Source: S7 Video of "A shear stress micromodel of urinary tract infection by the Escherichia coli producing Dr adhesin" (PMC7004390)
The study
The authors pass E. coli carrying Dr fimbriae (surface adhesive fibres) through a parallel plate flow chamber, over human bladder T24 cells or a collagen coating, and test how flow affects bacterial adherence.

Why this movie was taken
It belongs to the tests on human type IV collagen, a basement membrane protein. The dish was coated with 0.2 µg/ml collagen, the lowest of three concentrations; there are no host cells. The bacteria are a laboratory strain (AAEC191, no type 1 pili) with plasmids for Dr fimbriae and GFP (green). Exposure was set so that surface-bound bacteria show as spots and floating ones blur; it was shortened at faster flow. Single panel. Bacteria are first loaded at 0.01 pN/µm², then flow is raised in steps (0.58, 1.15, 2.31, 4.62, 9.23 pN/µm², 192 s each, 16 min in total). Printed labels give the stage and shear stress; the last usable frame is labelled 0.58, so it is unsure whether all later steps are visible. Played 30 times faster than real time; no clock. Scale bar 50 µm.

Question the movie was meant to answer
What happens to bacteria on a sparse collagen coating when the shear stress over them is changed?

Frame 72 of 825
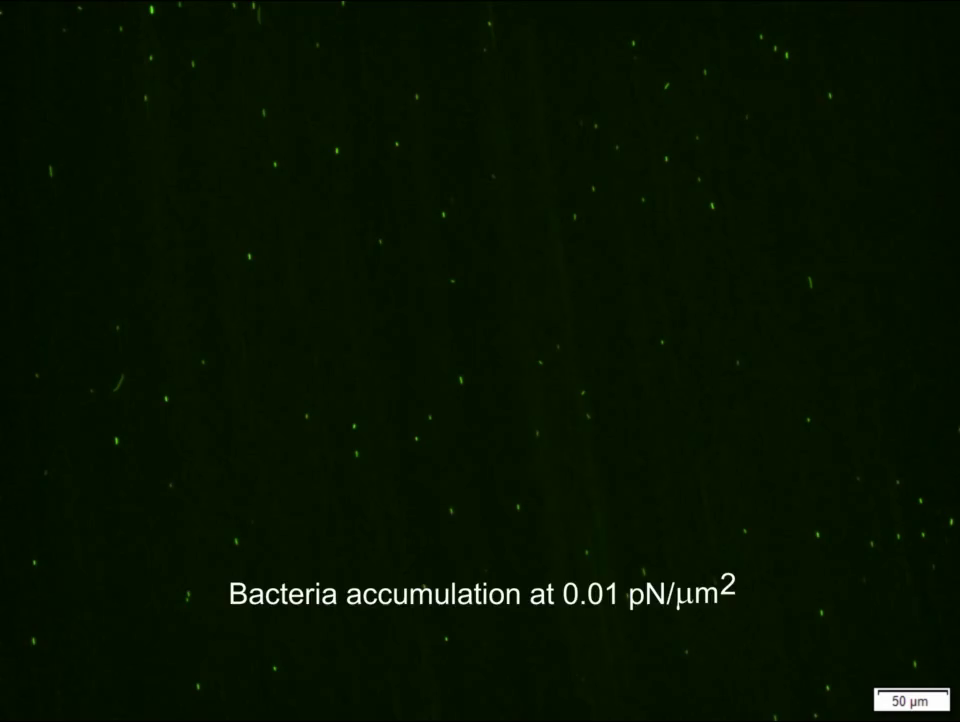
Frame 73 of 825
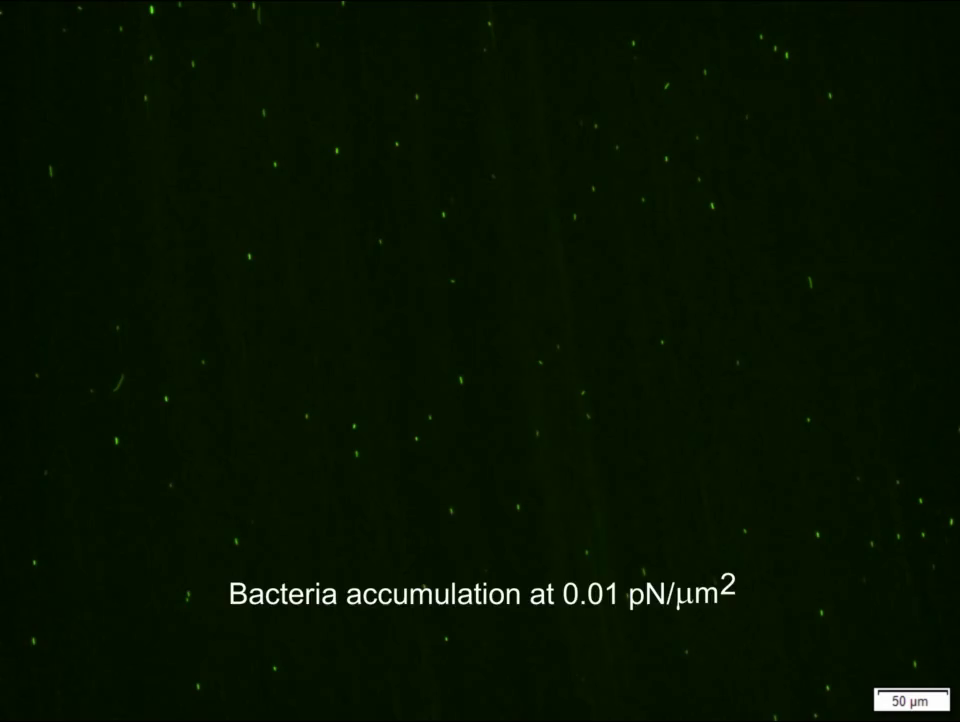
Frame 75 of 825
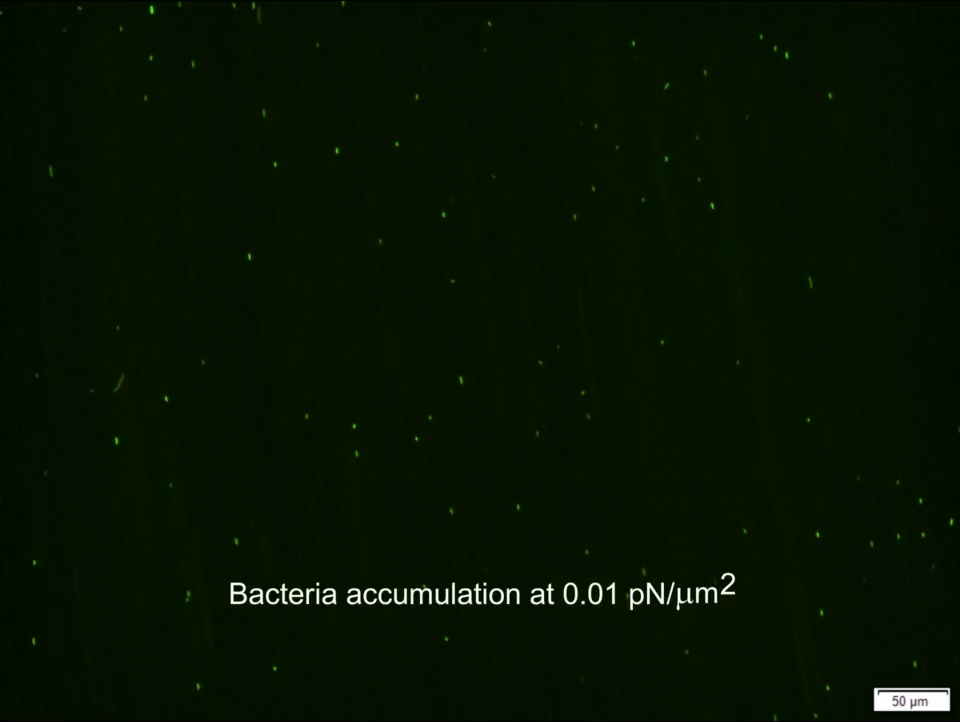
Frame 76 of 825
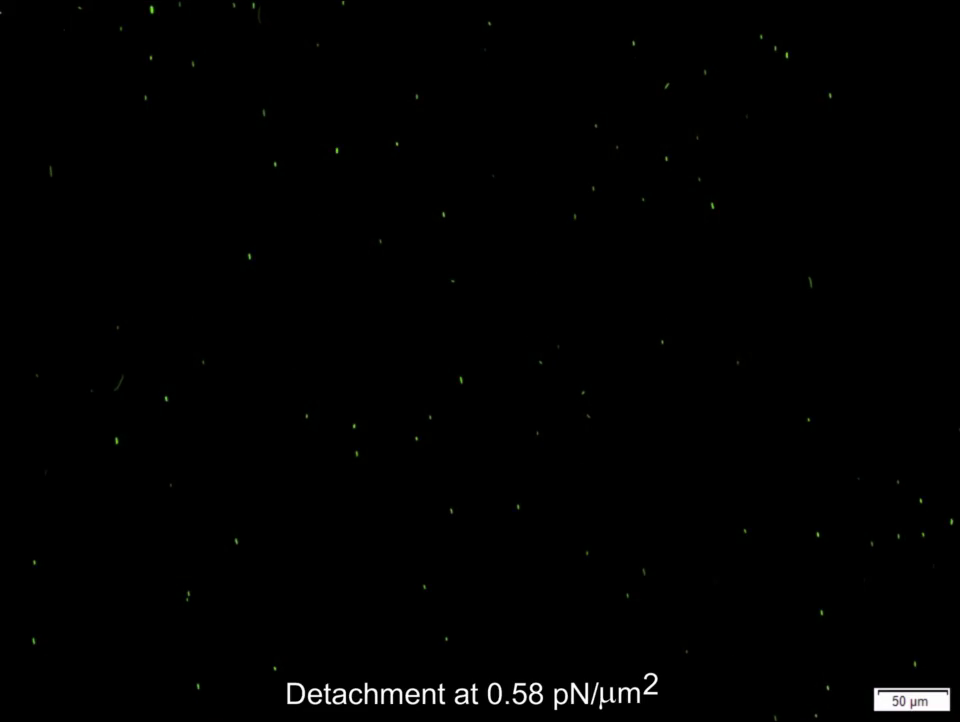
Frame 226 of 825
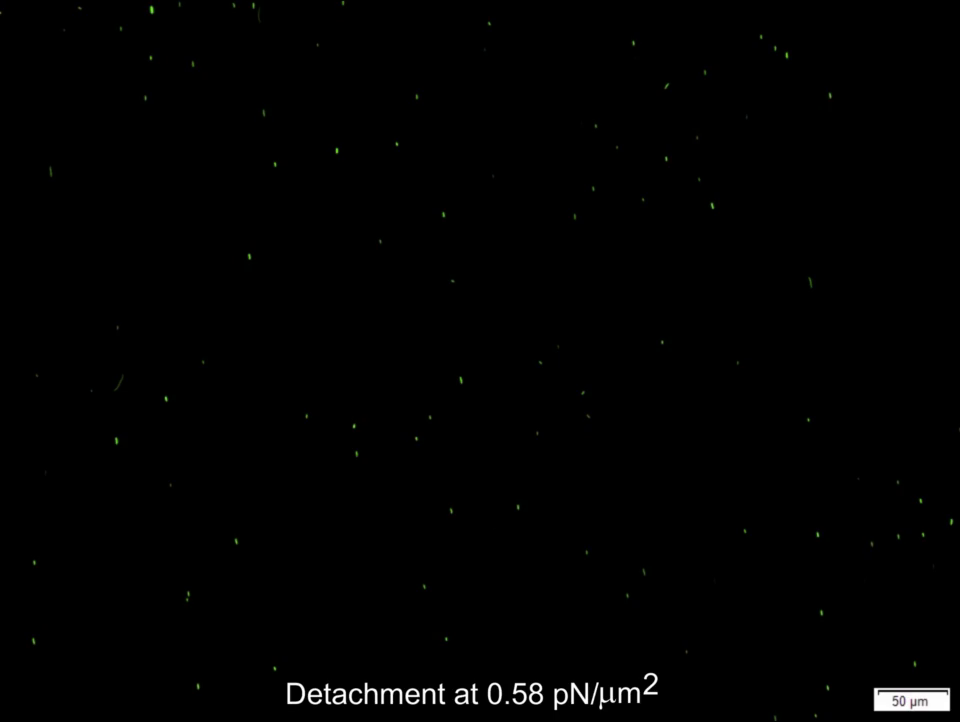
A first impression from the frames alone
A partial failure (jump or flip and re-hold) appears to mark the bacteria that let go at the next large force. Seen, as recorded in my summary: each rod jumps along the flow axis, the first by about 3 µm with reversed tilt, then holds again, and both are among only three cells lost at 4.62. Inference: some contacts broke and the cell pivoted over a remaining tether, or slid and rebound, leaving a weaker anchorage. If losses at 4.62 were random among 85 cells, both shifted cells being among the three lost would have a chance of about 1 in 1,200. The test was chosen after seeing the events and rests on two cells. The background describes cells as bound or floating and does not mention an intermediate state that predicts release. The extensible Dr fimbria or collagen itself could provide the remaining tether, but neither is seen.

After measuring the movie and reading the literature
Bacteria that jump on collagen later let go
In one movie, all four single bacteria on sparse collagen that suddenly moved by roughly one body length and then held again were washed away later, against 16 of 76 that did not jump; whether the jump weakened them is untested.

The claim lacks a replicate: no other movie shows detachment from collagen. The nearest test, on host cells, did not support a flow-specific reading: shifted bacteria are lost more often, but sideways and upstream shifts predict loss nearly as well as downstream ones. In accumulation movies the outcome is mixed, with no excess in S5 at 20 µg/ml.

Within this movie the two events are real. One rod moves 2.7 µm between frames 243 and 245, the other 3.5 µm between 491 and 493, while neighbours stay within 0.2 px. Each keeps its length, changes tilt by 12-22° and then holds. Both are gone at or within about 5 s of the step to 4.62 pN/µm², when one other tracked cell also leaves. No other bacterium landed in any detachment stage, so a swap of cells is very unlikely.

Tracking 80 isolated cells reveals two more rods that jump and hold, both at 9.23, both lost later. In all, 4 of 4 cells shifting by more than 1 px are lost, against 16 of 76 others. Without the two that suggested the idea it is 2 of 2 (p = 0.011). A fifth apparent shifter survived; the picture shows a doublet losing its partner. Counted as a shifter, it would make 4 of 5, or 2 of 3 without the first two (p about 0.13, my arithmetic). Smaller shifts above 0.65 px give 8 of 8, but the threshold was chosen afterwards and two coincide with stage switches. Two cells shifted 0.52-0.57 px and survived. Twelve of 20 lost cells showed no shift above 0.65 px, so a shift is not required.

The cause is inferred. In these four cells displacement is 0.73 to 1.09 of rod length and one old pole lies 0.30-0.55 µm from a new pole. This fits a rod pivoting about a remaining contact near one end. A short slide and rebinding is not excluded at 2.56 s per decoded frame. Neither tether nor flow polarity was seen. The data cannot tell a cell weakened by its jump from one weakly held all along.

The source paper plots counts only (Fig 4C, S4 Fig) and reports that bacteria binding to collagen stop abruptly and do not roll. The nearest paper opened, PMC4256016, describes bound E. coli creeping under force without detaching; PMC5491521 reports rare displaced cells that never detached. What is left as new is small: in one field, four jumps that each preceded loss.

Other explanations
(a) Short slide or release and rebinding within 2.56 s, about 27%. For: A and B move along the streak axis slightly better than a strict pole-fixed flip would. Against: distance follows rod length in four cells, but rank agreement alone is 1 in 24; E turns by about 90°.
(b) Fimbrial stretch, as with type 1 pili, about 7%. Against: abrupt, within a constant-flow stage, with a tilt change.
(c) One cell leaves and another lands, under 3%. No other landing in any stage; same length.
(d) Drift, codec or exposure artefact for the four large shifts, under 3%. Neighbours stay put and A, B and E move well inside a stage; F moves about 5-8 s after the 9.23 switch. A real concern for the 0.5-0.9 px shifts.
Separate question, shift against later loss: chance remains possible for the association, since the independent large shifters number two. Rod length is not an obvious confound: A and B are long, E and F short (population 10th to 90th percentile 2.6 to 6.1 px; lost median 4.14, kept 3.62). Brightness p = 0.61, elongation p = 0.13.

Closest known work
Nearest: PMC4256016 (opened in passages): E. coli bound by type 1 fimbriae creep forward under raised shear and relax partly back; none detached. Same: bound cells move under force through several tethers. Differs: creep, another adhesin, no link to loss.
PMC3683016 (opened in passages): displacements up to about 4.5 µm along flow, from pilus uncoiling on flow changes. Differs: here single jumps within a constant-flow stage.
PMC5491521 (opened in passages): reversible multiple tethers; rare cells moved several µm but never detached. Differs: here the shifted cells are lost.
PMC7004390 (source, opened): counts and initial motion only.
PMC5974025 (opened by keyword): nothing matching in the passages returned.
PMC10117878, PMC11263347, PMC6581867: openings only, not opened.
Left as new: a discrete late jump preceding loss, in four Dr-fimbriated cells of one movie.

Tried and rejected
Doublet (188,595): read as a partner leaving, not a shift; effect of including it is stated. (259,15), tracker hop, and (933,566), dim, were excluded; edge and label areas were not used. Flow polarity from loading streaks: inconclusive. S5/S6 tracking: unreliable. First T24 run returned nothing; rerun showed an excess, but the directional control failed, so it is not counted as replication. Risk-set values printed as 0.0 mean below the simulation's resolution.

